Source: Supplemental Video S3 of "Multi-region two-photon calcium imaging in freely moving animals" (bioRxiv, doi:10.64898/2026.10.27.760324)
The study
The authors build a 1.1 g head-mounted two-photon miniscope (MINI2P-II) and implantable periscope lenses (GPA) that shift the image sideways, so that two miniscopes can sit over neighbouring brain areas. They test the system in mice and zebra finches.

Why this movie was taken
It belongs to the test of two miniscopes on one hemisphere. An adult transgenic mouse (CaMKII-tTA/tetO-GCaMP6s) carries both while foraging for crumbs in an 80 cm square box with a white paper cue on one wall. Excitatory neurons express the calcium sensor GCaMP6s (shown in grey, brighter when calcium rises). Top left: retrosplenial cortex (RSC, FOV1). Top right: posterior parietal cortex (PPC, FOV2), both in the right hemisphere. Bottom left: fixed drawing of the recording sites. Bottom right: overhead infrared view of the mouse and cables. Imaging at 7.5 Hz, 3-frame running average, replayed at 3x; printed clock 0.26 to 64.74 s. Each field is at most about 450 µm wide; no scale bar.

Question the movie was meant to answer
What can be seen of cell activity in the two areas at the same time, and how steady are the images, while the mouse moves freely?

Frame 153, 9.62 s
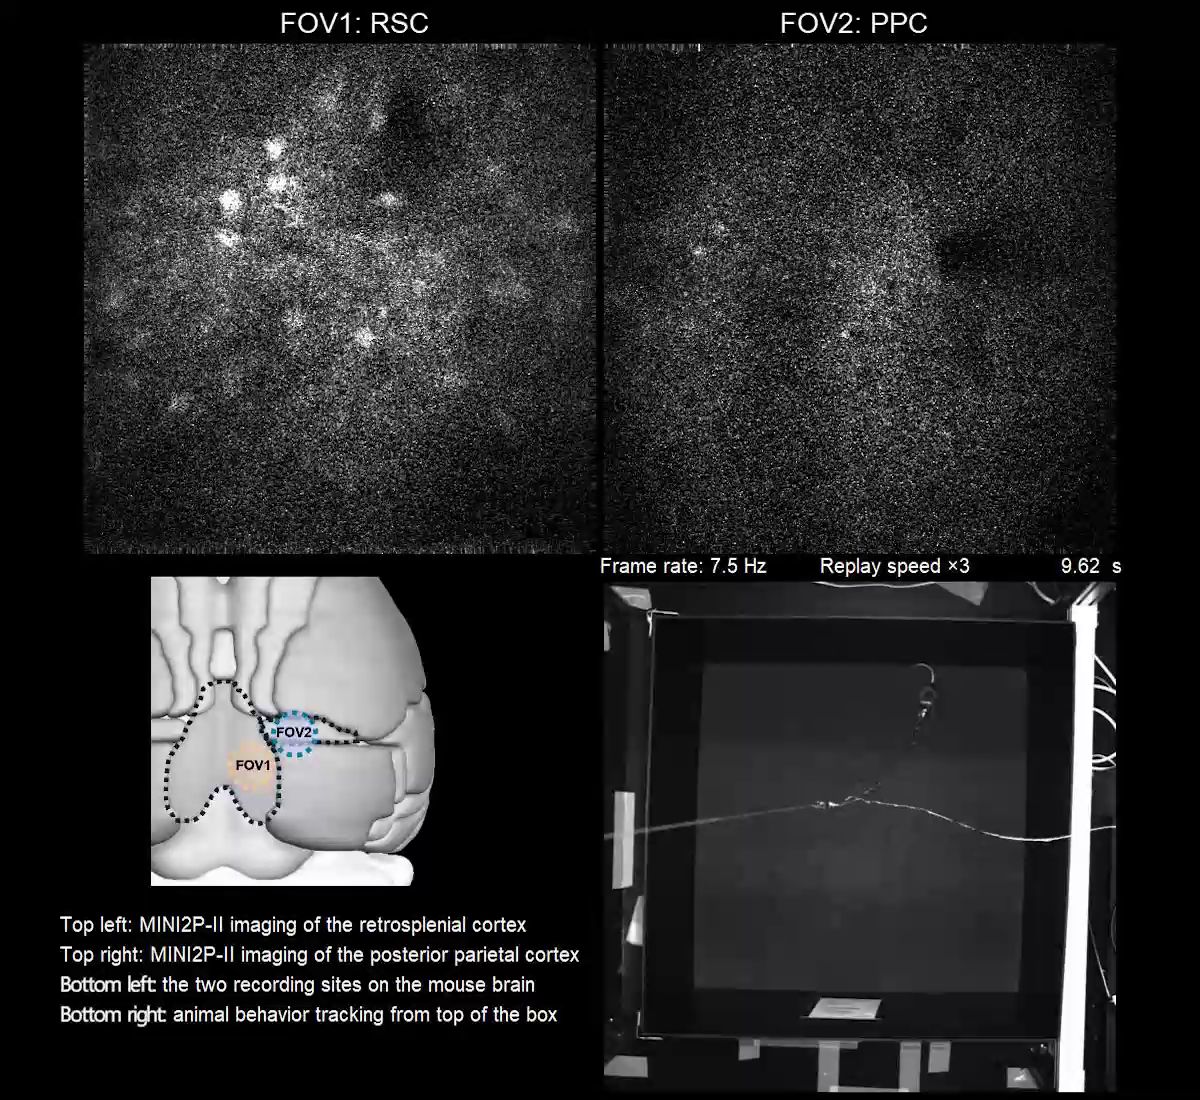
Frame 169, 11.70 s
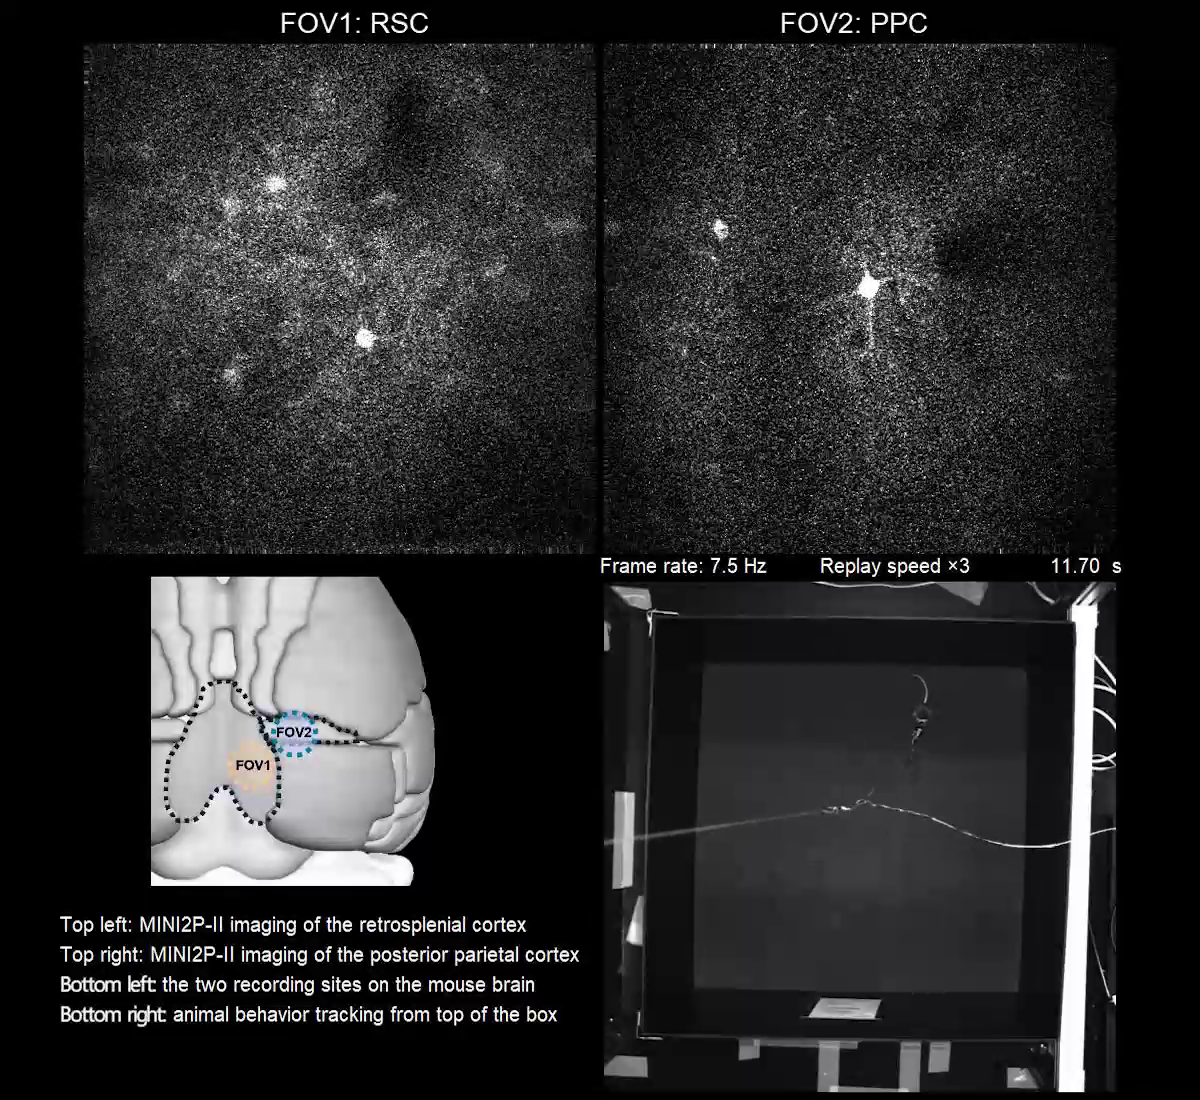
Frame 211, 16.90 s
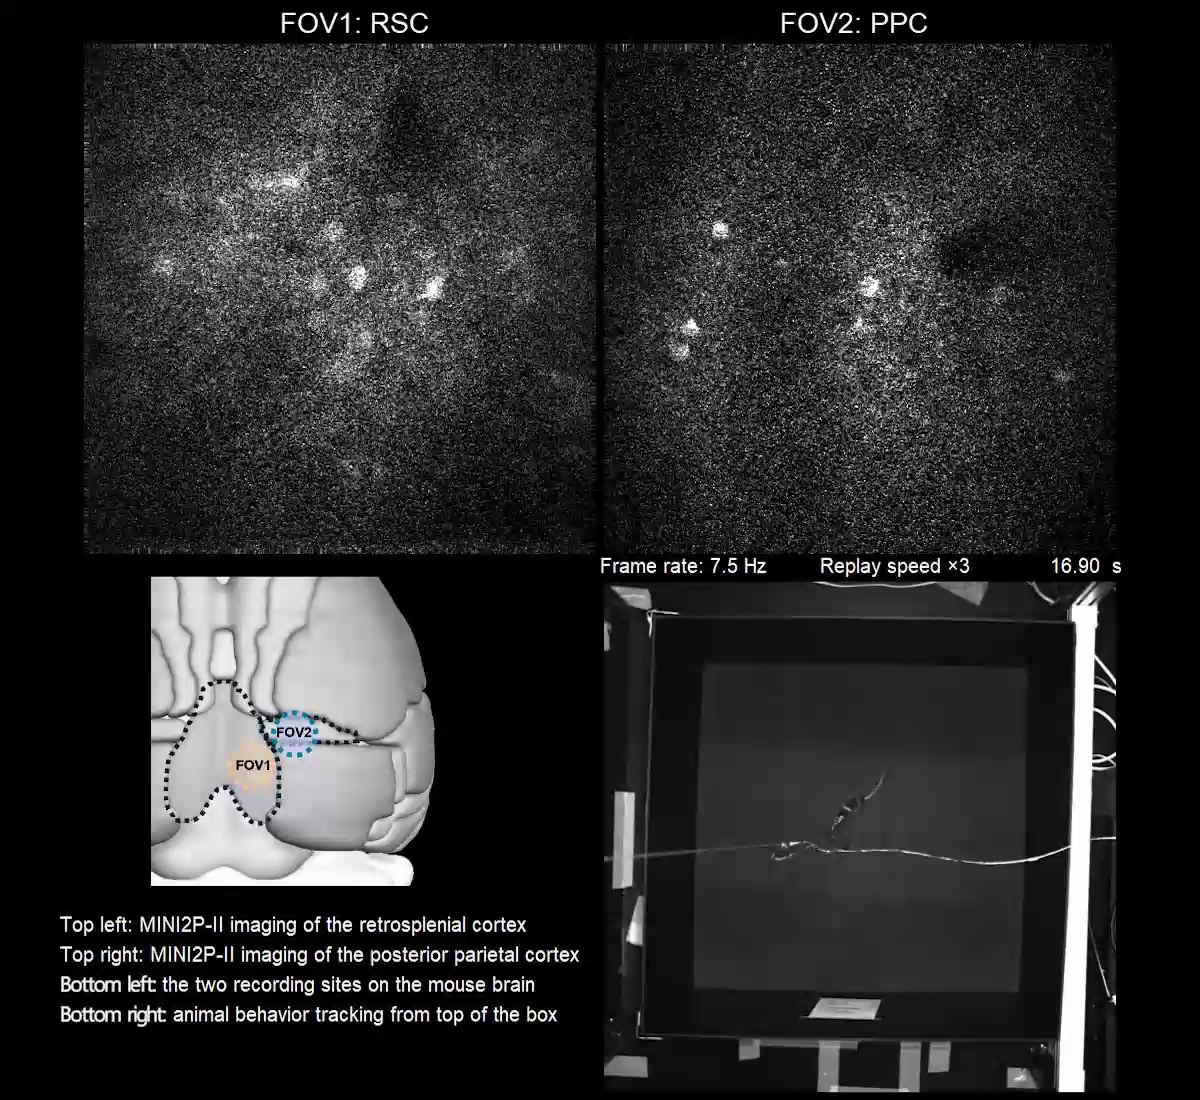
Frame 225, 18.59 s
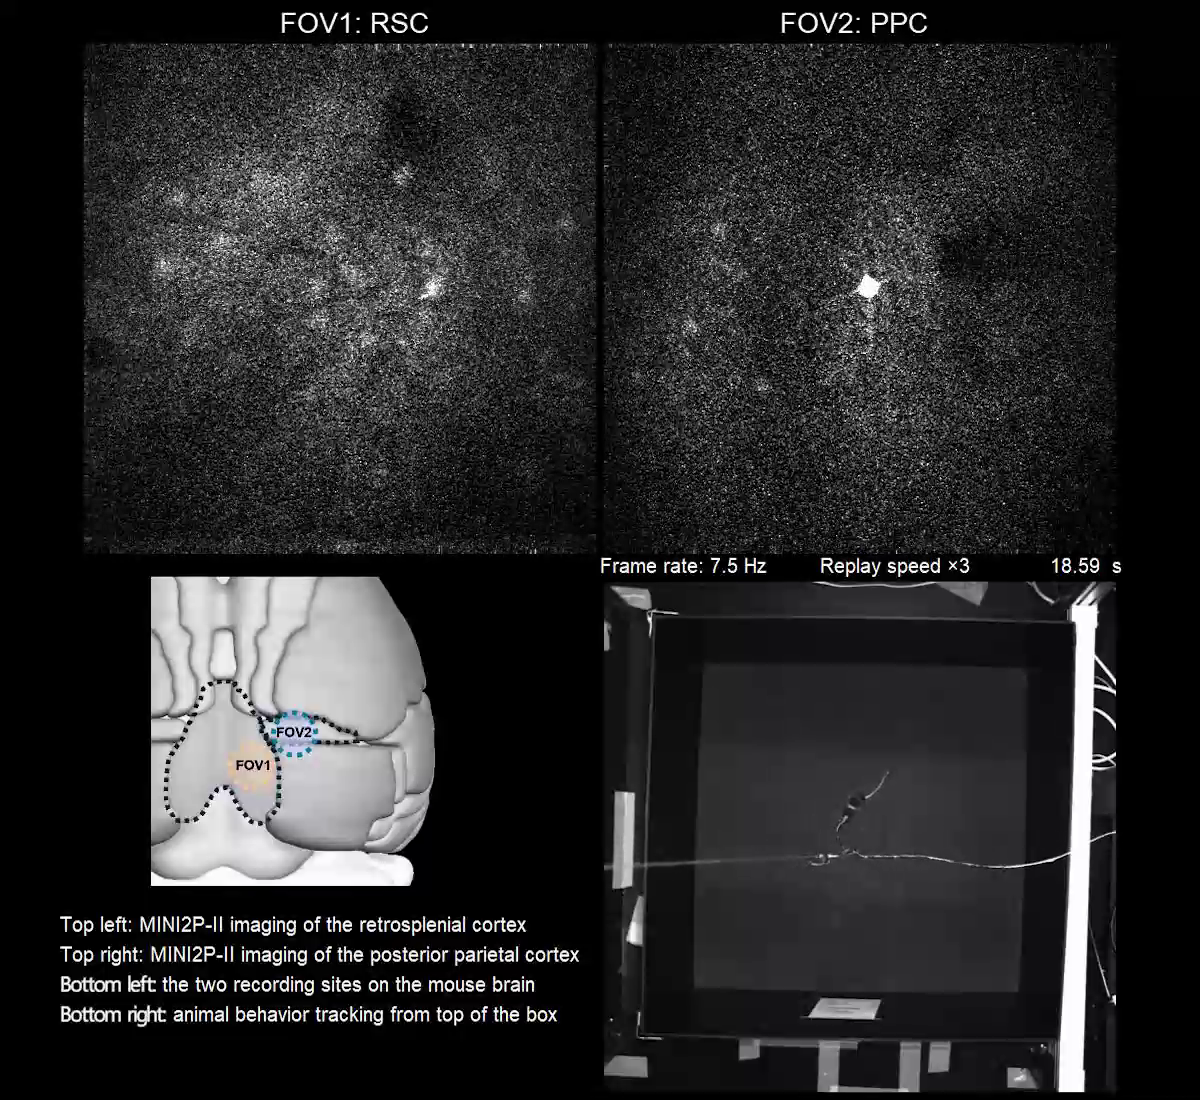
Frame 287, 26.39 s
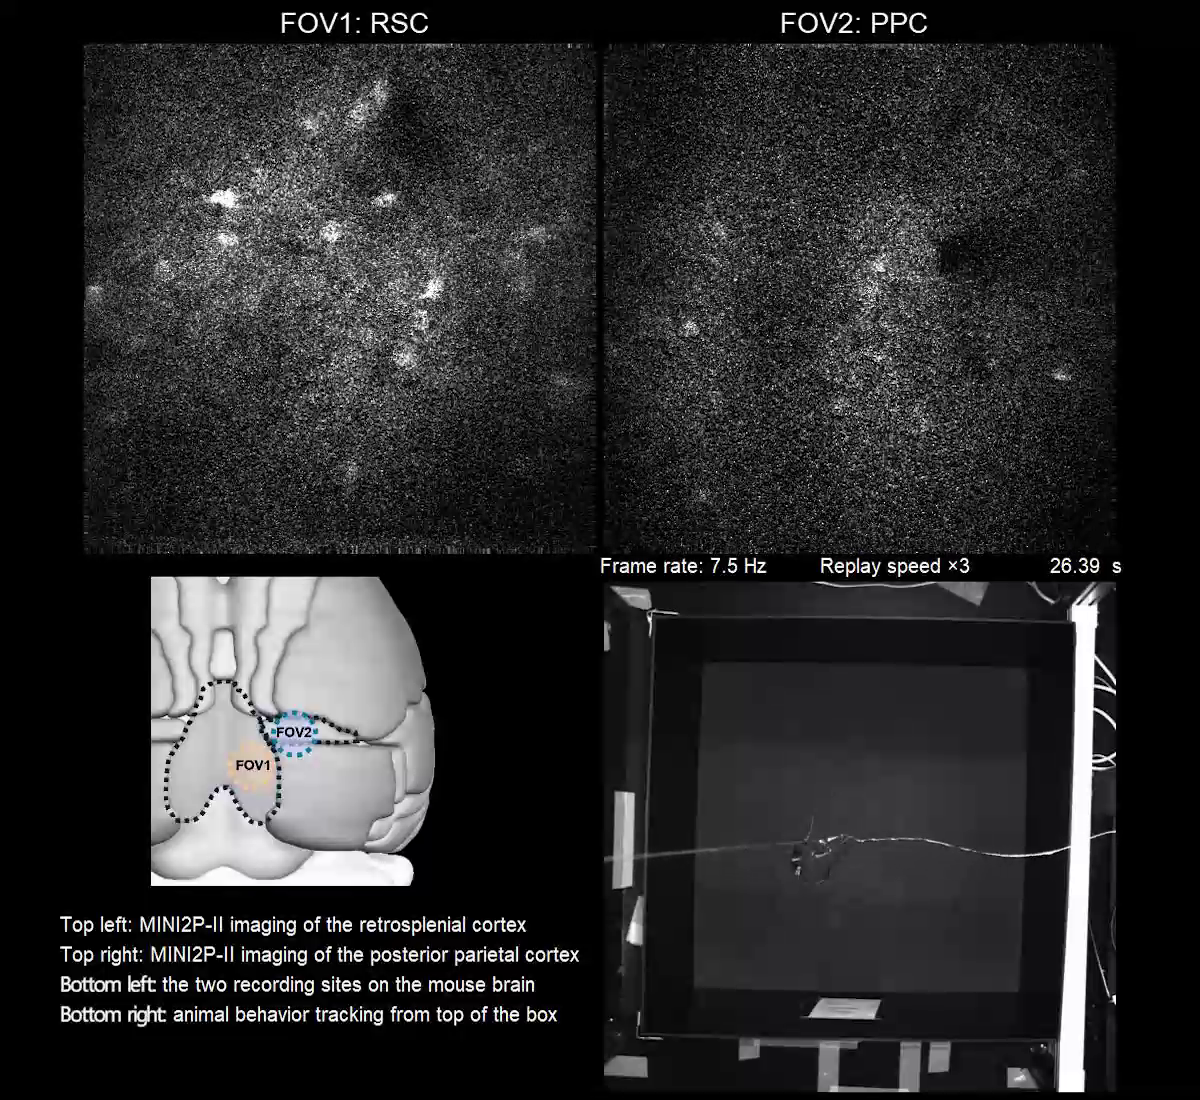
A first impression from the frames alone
Somatic bursts in one PPC neuron fill its dendrites to very different degrees. Seen in frames and notes: radiating dendrites are strongly lit at 11.7 s but only faintly in the bursts near 17.5 and 26.9 s, although the soma becomes intense each time. The first dendritic signal fades while the soma stays bright for seconds. Established: back-propagation depends on firing rate, inhibition and neuromodulation. Inference: dendritic invasion may be gated by brain state or input, or the first event may include a dendritic calcium spike. Saturation of the displayed soma prevents comparing burst size, and a depth difference could hide dendrites.

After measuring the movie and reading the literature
Parietal neuron's branches fade before its cell body
In one parietal neuron the main branch lost its glow faster than the clipped cell body in four of four brightenings, and the branch that seemed dim in a later burst lit up strongly about a second after the compared frame, so special gating of the branches is not needed to explain the pictures.

One neuron in the parietal field, beside a vessel shadow, bursts strongly and lights its processes. The first reader saw these glow at 11.7 s but hardly at 17.5 and 26.9 s, although the cell body looked equally intense, and proposed gated invasion or a dendritic calcium spike.

Two tests went against a broad account. Across 8 automatically selected V1 and M1 cells, the dendrite fell more than the soma in 3, never beyond 2 noise SD, and 5 went the other way. Most of these were M1 cells at every fourth frame and the picks were not inspected, so this is weak evidence, but it forbids a general claim. A fast-decaying model of the branch also did no better than shifted data. The decisive test, an unclipped soma with depth control, cannot be run here.

What is seen concerns one neuron. The branches are real and fade while the body stays white. Using saturated area as a rough soma measure, the main branch fell more than the soma in four of four brightenings. In the first, soma area went from 64 to 68 while the branch halved, 48 to 22. Saturated area compresses amplitude, so the soma's own decline may be understated.

The claimed contrast between bursts is largely one of timing. Frame 216 is the onset of the later burst. By frames 225-230 the branch has reached 77% of its first-burst level. The burst near 27 s is smaller in the soma too. Branch and soma area correlate at 0.70, above all 41 circular shifts.

Scaling is not exact. In four windows with near-equal soma area the branch varied twofold. All four branches are brighter in burst 1 than at the burst 3 peak, but only the right one passes 2 null SD, with masks drawn on burst 1. A depth shift or a cell just below the soma could add to this; the texture check showed no distinct plane, but was never validated.

A hand-picked V1 neuron in Video S1 loses most of its branch signal while its soma keeps about 80% of its rise. It is partly clipped, and the branch partly rebounds.

The source figures of this session, 4, 5, S4 and S5, plot no dendrites; Fig. 4I shows the cell as a white blob without a trace. Slower somatic kinetics and amplitude-dependent attenuation are published in V1 (PMC6974354), and soma-dendrite kinetics in freely moving mice (PMC12318034).

Verdict: the fading is genuine in this cell and resembles known kinetics; gating is unsupported, though not excluded.

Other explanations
1. Gated invasion or a dendritic calcium spike in burst 1, about 10%. For: all four branches brighter than at the burst 3 peak, right branch 2.4 null SD. Against: only 1 of 4 beyond 2 SD, masks favour burst 1, main branch recovers to 77%; no voltage or spike data. The decisive test, unclipped soma with depth control, cannot be run on this movie.
2. Focal-plane change, about 15%. For: different thin processes at 216-221 and 166-171; axial resolution about 16-20 um. Against: lateral shifts of at most 1 px during the bursts and neuropil texture correlation 0.92 between burst windows, as for most pairs (0.90-0.92), split-half 0.95-0.97. That test was never shown to detect a real depth shift, so this rival stays open.
3. A neighbouring cell just below the soma, lit at 183-188 and 209-213, adding light to the descending branch, about 10%, or contributing alongside the others.
4. Mask selection and noise: likely for the residual. 
5. Behaviour: motion energy 0.28-0.33 in all bursts, but the crop was not checked and there are only four events; untested in effect.

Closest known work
Nearest: PMC12318034 (opened), RSC somata and apical dendrites imaged together in freely behaving mice with a two-photon miniscope; mostly global events; soma and dendrite event kinetics compared (its Fig. 4d, f). Same: free behaviour, miniscope, joint imaging. Differs: RSC, GCaMP6f, many events. PMC6974354 (opened): V1 layer 5, GCaMP6s; rise and decay slower in soma than in dendrites; about 40% of somatic events attenuate towards the tuft by amplitude and distance; coupling unaffected by locomotion. Differs: apical tuft imaging in V1. PMC5504123 (opened): basal-dendrite calcium depends on spike pattern and distance; recorded spike trains replayed in L5 cells. PMC8979587 (abstract only): branch-specific failure of calcium influx in L2/3. Left as new: nothing established; only the unproven single-branch residual in one PPC cell.

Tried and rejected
Fast-decay model of the branch: withdrawn after the circular-shift null. Automatic screen in V1 and M1: did not support generalisation; its branch picks were not inspected. My earlier description of the V1 cell as unsaturated was wrong. Halo ring as unsaturated soma measure: too noisy. Vessel darkness as focus proxy: uninformative. First stack loading failed; first soma localisation hit printed text, so its trace is void. RSC cells: dendrites not separable from bright neighbours.

